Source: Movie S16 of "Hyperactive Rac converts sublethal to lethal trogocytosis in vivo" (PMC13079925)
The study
The authors use the Drosophila egg chamber, in which somatic follicle cells surround 15 nurse cells and one oocyte, to test what activated Rac in a few migratory follicle cells, the border cells, does to the egg chamber. They combine live and fixed imaging.

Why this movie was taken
It is the control for a matching movie with activated Rac (Rac G12V). slboGal4 drives a neutral transgene (UAS-LacZ) and UAS-PH(PLCδ)-GFP, a membrane marker (green). The paper says slboGal4 is expressed in border cells and, at mid stage 9, in a small subset of posterior follicle cells. Magenta is MitoSOX, a dye that senses mitochondrial superoxide. Single panel with both channels merged; parts of other egg chambers are in view. One frame every 3 min; printed clock (h:min) from 00:00 to 01:42. The scale bar has no printed length; the related figure panels give 50 µm. The egg chamber's stage is not stated for this movie.

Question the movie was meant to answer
Where is the MitoSOX signal in a control egg chamber, and does it change over time?

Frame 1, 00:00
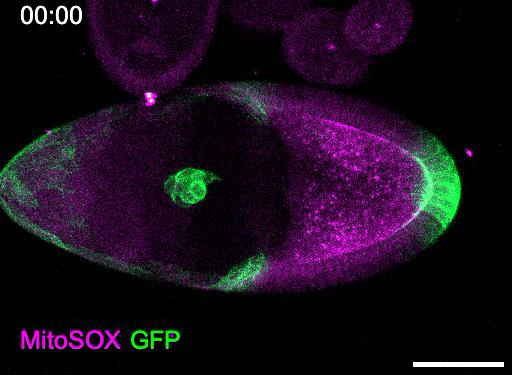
This egg chamber is a germline cyst, 15 nurse cells feeding one oocyte through ring canals, wrapped in somatic follicle epithelium. During stage 9, border cells normally leave the anterior epithelium as a cluster carrying nonmotile polar cells and squeeze between nurse cells toward the oocyte. Oocyte-derived ligands guide them through receptor tyrosine kinases, and Rac drives actin-based protrusion at the front. Here Rac is left at its normal level, so the movie sets the baseline for asking whether hyperactive Rac in these few cells raises mitochondrial superoxide elsewhere.

The cluster has already detached and is more than halfway across the nurse cells. PH-GFP outlines several tightly joined cells and one tapered protrusion pointing toward the oocyte, as expected of a polarised leader cell. With the columnar follicle cells gathered over the oocyte, this is probably late stage 9. PH-GFP also marks posterior follicle cells, anterior stretched cells and cells at the nurse cell–oocyte boundary, likely centripetal cells, so the driver is not confined to border cells.

MitoSOX is strongest and punctate in the oocyte, moderate in the overlying follicle cells, and low in nurse cells, including those touching the cluster. The border cells show no obvious signal. Uneven dye penetration or oocyte yolk autofluorescence could contribute to this pattern.

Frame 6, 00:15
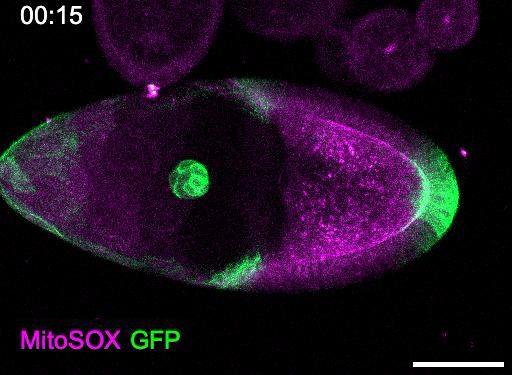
The border cell cluster has pulled in its leading protrusion and rounded up, with little net progress toward the oocyte. The protrusion was still extended at 00:03, short by 00:06 and gone by 00:09, and no replacement appears in this plane by 00:15. The cluster's centre has gained less than 2 µm, if the bar is 50 µm. The PH-GFP outlines inside it have also changed arrangement, so the cells are probably shifting or rotating while staying joined. Border cells elsewhere alternate between running and rotating, and can exchange positions (PMC5382290). The loss of the front therefore probably reflects normal turnover of Rac-driven actin, though a new protrusion could lie out of focus.

MitoSOX keeps its distribution, high in the oocyte and lowest in the nurse cells ahead of the cluster, but it has begun to rise slightly everywhere: about 15% in anterior nurse cells, 10% in follicle cells and 3–8% in the oocyte. The neighbouring egg chamber rises by about as much, so this is probably dye loading or build-up of oxidised dye rather than an effect of the border cells. The oocyte's puncta change position between frames, consistent with cytoplasmic movement. Normal protrusion turnover brings no evident extra signal nearby.

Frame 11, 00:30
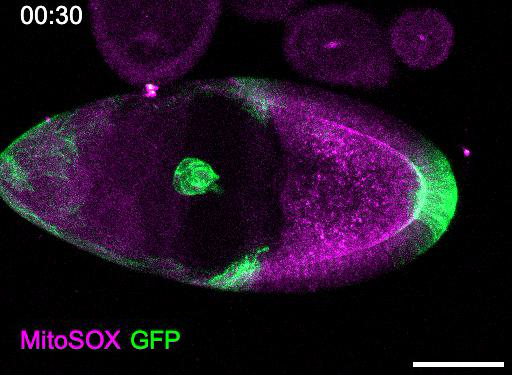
The border cell cluster has rebuilt its front facing the oocyte, so the earlier rounding was a pause between protrusions rather than a loss of polarity. PH-GFP first shows a faint process at 00:18, which persists and broadens on one side of the front. A second, brighter point appears beside it by 00:21 and becomes a short tapered tip by 00:30. Two protrusions now point toward the oocyte together, the fainter perhaps partly out of focus. Guidance receptor signalling has probably raised Rac activity again at the front, in one forked leader or in two neighbouring cells competing to lead. The cluster body has advanced about 3 µm since 00:15 (bar taken as 50 µm), staying compact, as expected if adhesion and traction are only beginning to engage.

At one side of the nurse cell–oocyte boundary, the PH-GFP-positive cells extend a thin process about 3 µm further inward, mostly between 00:21 and 00:30. It could be the start of centripetal movement, though slight focus drift could contribute.

MitoSOX continues its slow, general rise, now about 30% above the start in anterior nurse cells and in the neighbouring egg chamber, and 10–20% in the oocyte. The nurse cells ahead of the cluster brighten too but stay dimmest, with no step as the protrusions form.

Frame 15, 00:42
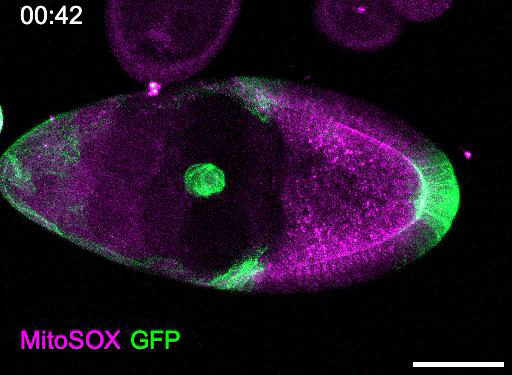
The border cell cluster has spent its renewed front on forward movement and then lost it. PH-GFP shows both protrusions reaching further toward the oocyte until about 00:36, flanking a notch like a forked front. Both are shorter by 00:39 and absent by 00:42, while the rear moved up steadily. The body gained roughly 5 µm (bar taken as 50 µm), close to 0.45 µm per minute, so the cluster rounded up as its body caught up with its front. Probably the front gripped nurse cell surfaces through DE-cadherin, which is needed on both border cells and nurse cells (PMC5382290), while actomyosin contraction drew in front and rear. The fork suggests that two protrusions can share an advance, rather than one leader doing all the work. Tumbling, or protrusions leaving the focal plane, could contribute to the rounding, since the cluster's outline also became smaller.

The thin PH-GFP process at the nurse cell–oocyte boundary has not advanced, so this interval does not support ongoing centripetal movement.

MitoSOX remains high in the oocyte, with shifting puncta and a steady line along its border with the follicle cells. The slow rise continues in all tissues, including the neighbouring egg chamber. Nurse cells beside the cluster stay dimmest and show no abrupt change during this productive step.

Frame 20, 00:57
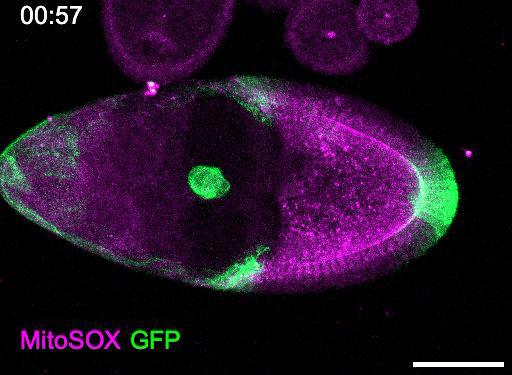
The border cell cluster has started another protrusion cycle, and this time the front changes from a narrow point to a broad lobe. PH-GFP shows a small tip facing the oocyte by 00:45, which persists through 00:51. By 00:54 a blunt bulge has replaced it, and at 00:57 this looks like a separately outlined cell or cell part at the front. Probably Rac-driven actin first extended a thin process, then the leader's body moved into it. A change of leader by rotation, or a shift of the tip out of focus, would look similar. The cluster has gained only about 2 µm (bar taken as 50 µm), so the new front has yielded little travel so far.

The PH-GFP-positive cells at the nurse cell–oocyte boundary have not moved further inward.

MitoSOX-bright puncta gather and disperse near the oocyte's side, while the general level keeps climbing. It is now about 1.5 times the start in anterior nurse cells and nearby follicle cells, about 1.2 times in the oocyte, and about 1.7 times in the neighbouring egg chamber. The columnar follicle cells have thus come level with the average of the oocyte. The nurse cells around the cluster remain the dimmest though they brighten as well, so this new front brings no detectable local superoxide response beyond the shared rise.

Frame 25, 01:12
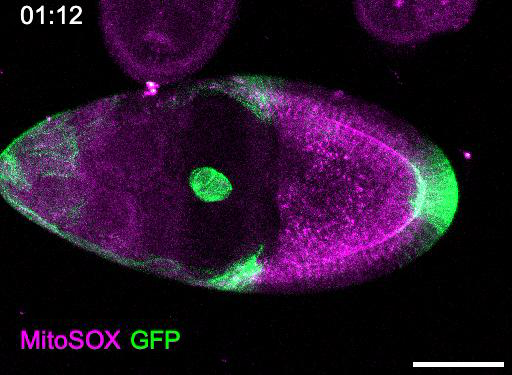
The border cell cluster has absorbed its front lobe into a smooth, compact ovoid with almost no travel. PH-GFP still outlines the lobe at 01:00. It then blends into a broader taper, and by 01:12 only a blunt point faces the oocyte. The cluster has advanced about 1 µm (bar taken as 50 µm) while the egg chamber's posterior pole stayed put, so this cycle was far less productive than the one ending at 00:42. Probably the front cell was drawn back among its neighbours, or they filled in beside it, without enough grip on the nurse cells to pull the cluster forward. Rotation of the lobe out of focus remains possible. The membrane outlines inside have rearranged, but the cells stay joined.

The oocyte is closing the distance instead: its anterior surface opposite the cluster has edged about 5 µm toward the nurse cells since 00:00, gradually, with the posterior pole fixed. This fits growth by yolk uptake, known for these stages, though a slow focus change could add to it. The cells at the nurse cell–oocyte boundary still show no inward progress.

MitoSOX puncta keep regrouping within the oocyte, probably carried by cytoplasmic flow. The general rise continues, fastest in proportion in nurse cells and follicle cells, and the columnar follicle cells now slightly exceed the oocyte's average. Nurse cells around the cluster remain the dimmest while the cluster nearly stalls.

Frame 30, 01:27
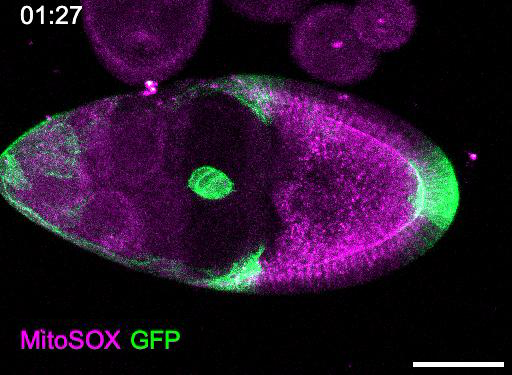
The border cell cluster has stalled but is still remodelling. Its body makes no measurable net advance, while PH-GFP shows sharper curved membranes crossing it, so several cells now appear stacked behind a broad front cell. Probably the cells are shifting or rotating against one another, held together by adhesion; in other border cell clusters, rotation gives little forward speed although the cells stay active (PMC5382290). A small focus change could also expose these borders. At 01:24 and 01:27 a hair-thin spike projects from the oocyte-facing end, perhaps a new actin-based probe. It is far smaller than the earlier protrusions and has yielded no travel.

The oocyte's anterior surface near its middle looks more rounded and gains another 1–1.5 µm toward the nurse cells (bar taken as 50 µm), continuing its slow earlier advance rather than pushing out suddenly. Oocyte growth is the simplest reading; cytoplasmic pressure or a drifting focal plane could shape the bulge. The cells at the nurse cell–oocyte boundary do not move inward.

MitoSOX puncta rearrange in the oocyte while the overall level still creeps up. Anterior nurse cells are nearly twice their starting level and now show brighter cytoplasm around large dim areas, probably their nuclei. The neighbouring egg chamber has doubled too. Nurse cells around the cluster have also brightened but stay the dimmest germline cells.

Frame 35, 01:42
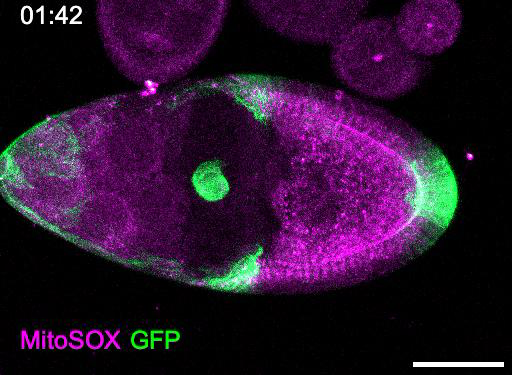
The border cell cluster has turned its activity sideways instead of toward the oocyte. It keeps its elongated shape through about 01:36, when a fine front spike is still visible, then shortens along the migration axis, with the spike gone by 01:39. At that point PH-GFP shows a small projection on the cluster's flank, which becomes a blunt lateral lobe by 01:42. The rear has drawn in by about 2 µm and the front tip by about 3 µm (bar taken as 50 µm), so there is no net advance. Probably the cells rotated and one is now probing between nurse cells off-axis; side protrusions are known to appear when restriction to the leader weakens (PMC6718686). The internal borders blur, so tilting through the focal plane could also contribute.

The oocyte's anterior surface moves about 2 µm further toward the cluster, while the cells at the nurse cell–oocyte boundary stay put.

MitoSOX puncta in the oocyte keep regrouping. Over 102 minutes the signal has risen steadily in every tissue, about 1.3-fold in the oocyte, 1.8 to 2-fold in columnar follicle cells, 2-fold in anterior nurse cells and more than 4-fold from a near-black start in the nurse cells next to the oocyte, which remain dimmest. The neighbouring egg chamber rose about 2.3-fold, so the cause is probably shared: continued dye loading, accumulating oxidised dye or light-driven oxidation. No jump accompanies the border cells' protrusion cycles.

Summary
In this control egg chamber, border cells migrate through the nurse cells by repeated protrusion, adhesion and contraction, normally coordinated by guidance receptors and Rac. PH-GFP shows the detached cluster more than halfway across the nurse cells at 00:00, with one protrusion facing the oocyte. That protrusion is gone by 00:09. A new process appears at 00:18, and two protrusions share the front from 00:21 to 00:39 while the body advances. A broad front lobe at 00:57 is absorbed by 01:12 with almost no travel. The cluster then stalls while remodelling, and has a lateral lobe at 01:42. Taking the bar as 50 µm, its body moves roughly 12 µm, nearly all before about 01:00, and does not reach the oocyte. The oocyte's anterior surface meanwhile creeps 8–9 µm toward it. PH-GFP-positive cells on one side of the nurse cell–oocyte boundary extend a thin process about 4 µm inward, mostly by 00:30; it persists without further clear progress. MitoSOX brightens steadily in every tissue, while the nurse cells around the cluster remain dimmest.

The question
MitoSOX is punctate and strongest in the oocyte at first, moderate in columnar follicle cells, weaker in anterior nurse cells, and lowest in the nurse cells next to the oocyte, through which the border cells move. It does change over time. From 00:00 to 01:42 it rises about 1.3-fold in the oocyte, 1.8 to 2-fold in columnar follicle cells, 2-fold in anterior nurse cells and more than 4-fold in the dim posterior nurse cells, while the empty background stays flat. Columnar follicle cells therefore match the oocyte's average by about 00:57 and slightly exceed it from 01:12, though the oocyte's cortex stays bright. The rise is gradual, with no jump at any protrusion cycle, and a neighbouring egg chamber rises about 2.3-fold. Continued loading, accumulating oxidised dye or light-driven oxidation are thus likelier than a border cell effect; MitoSOX fluorescence also reports non-specific oxidation and increases on binding DNA (PMC6278870). The matching activated-Rac movie brightens too, so a rise alone does not separate the conditions. The movie answers location clearly, but superoxide levels only partly: there is one plane, no intensity calibration and no unstained control.

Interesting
First, MitoSOX falls from anterior nurse cells to those bordering the oocyte, already at 00:00, and the gap narrows in proportion as the dimmest cells brighten most. These nurse cells may differ in mitochondrial content, activity or dye access. The gradient is clear in this plane, though the sharp straight steps in it are partly video compression; its cause is not known. Ratioing MitoSOX to a mitochondrial mass marker, with z-stacks, would test this.

Second, protrusions often produce little travel: the paired front of 00:21–00:39 accompanies advance, whereas the 00:57 lobe does not. Even the best interval, about 0.45 µm per minute, is below the roughly 1.5 µm per minute cited from 2D tracking elsewhere (PMC5382290). Grip on nurse cells may limit late movement, or imaging stress or the dye may slow it. I am moderately confident; volumetric imaging with E-cadherin and myosin reporters, at lower light dose, would help.

Third, the oocyte's anterior surface advances gradually toward the nurse cells from the first frames while the posterior pole stays fixed, and looks most rounded late. Oocyte growth by yolk uptake, known at these stages (PMC10112906), would explain it, so the gap to the cluster closes from both sides. Focal drift is possible, so confidence is moderate. Three-dimensional membrane imaging would distinguish these.

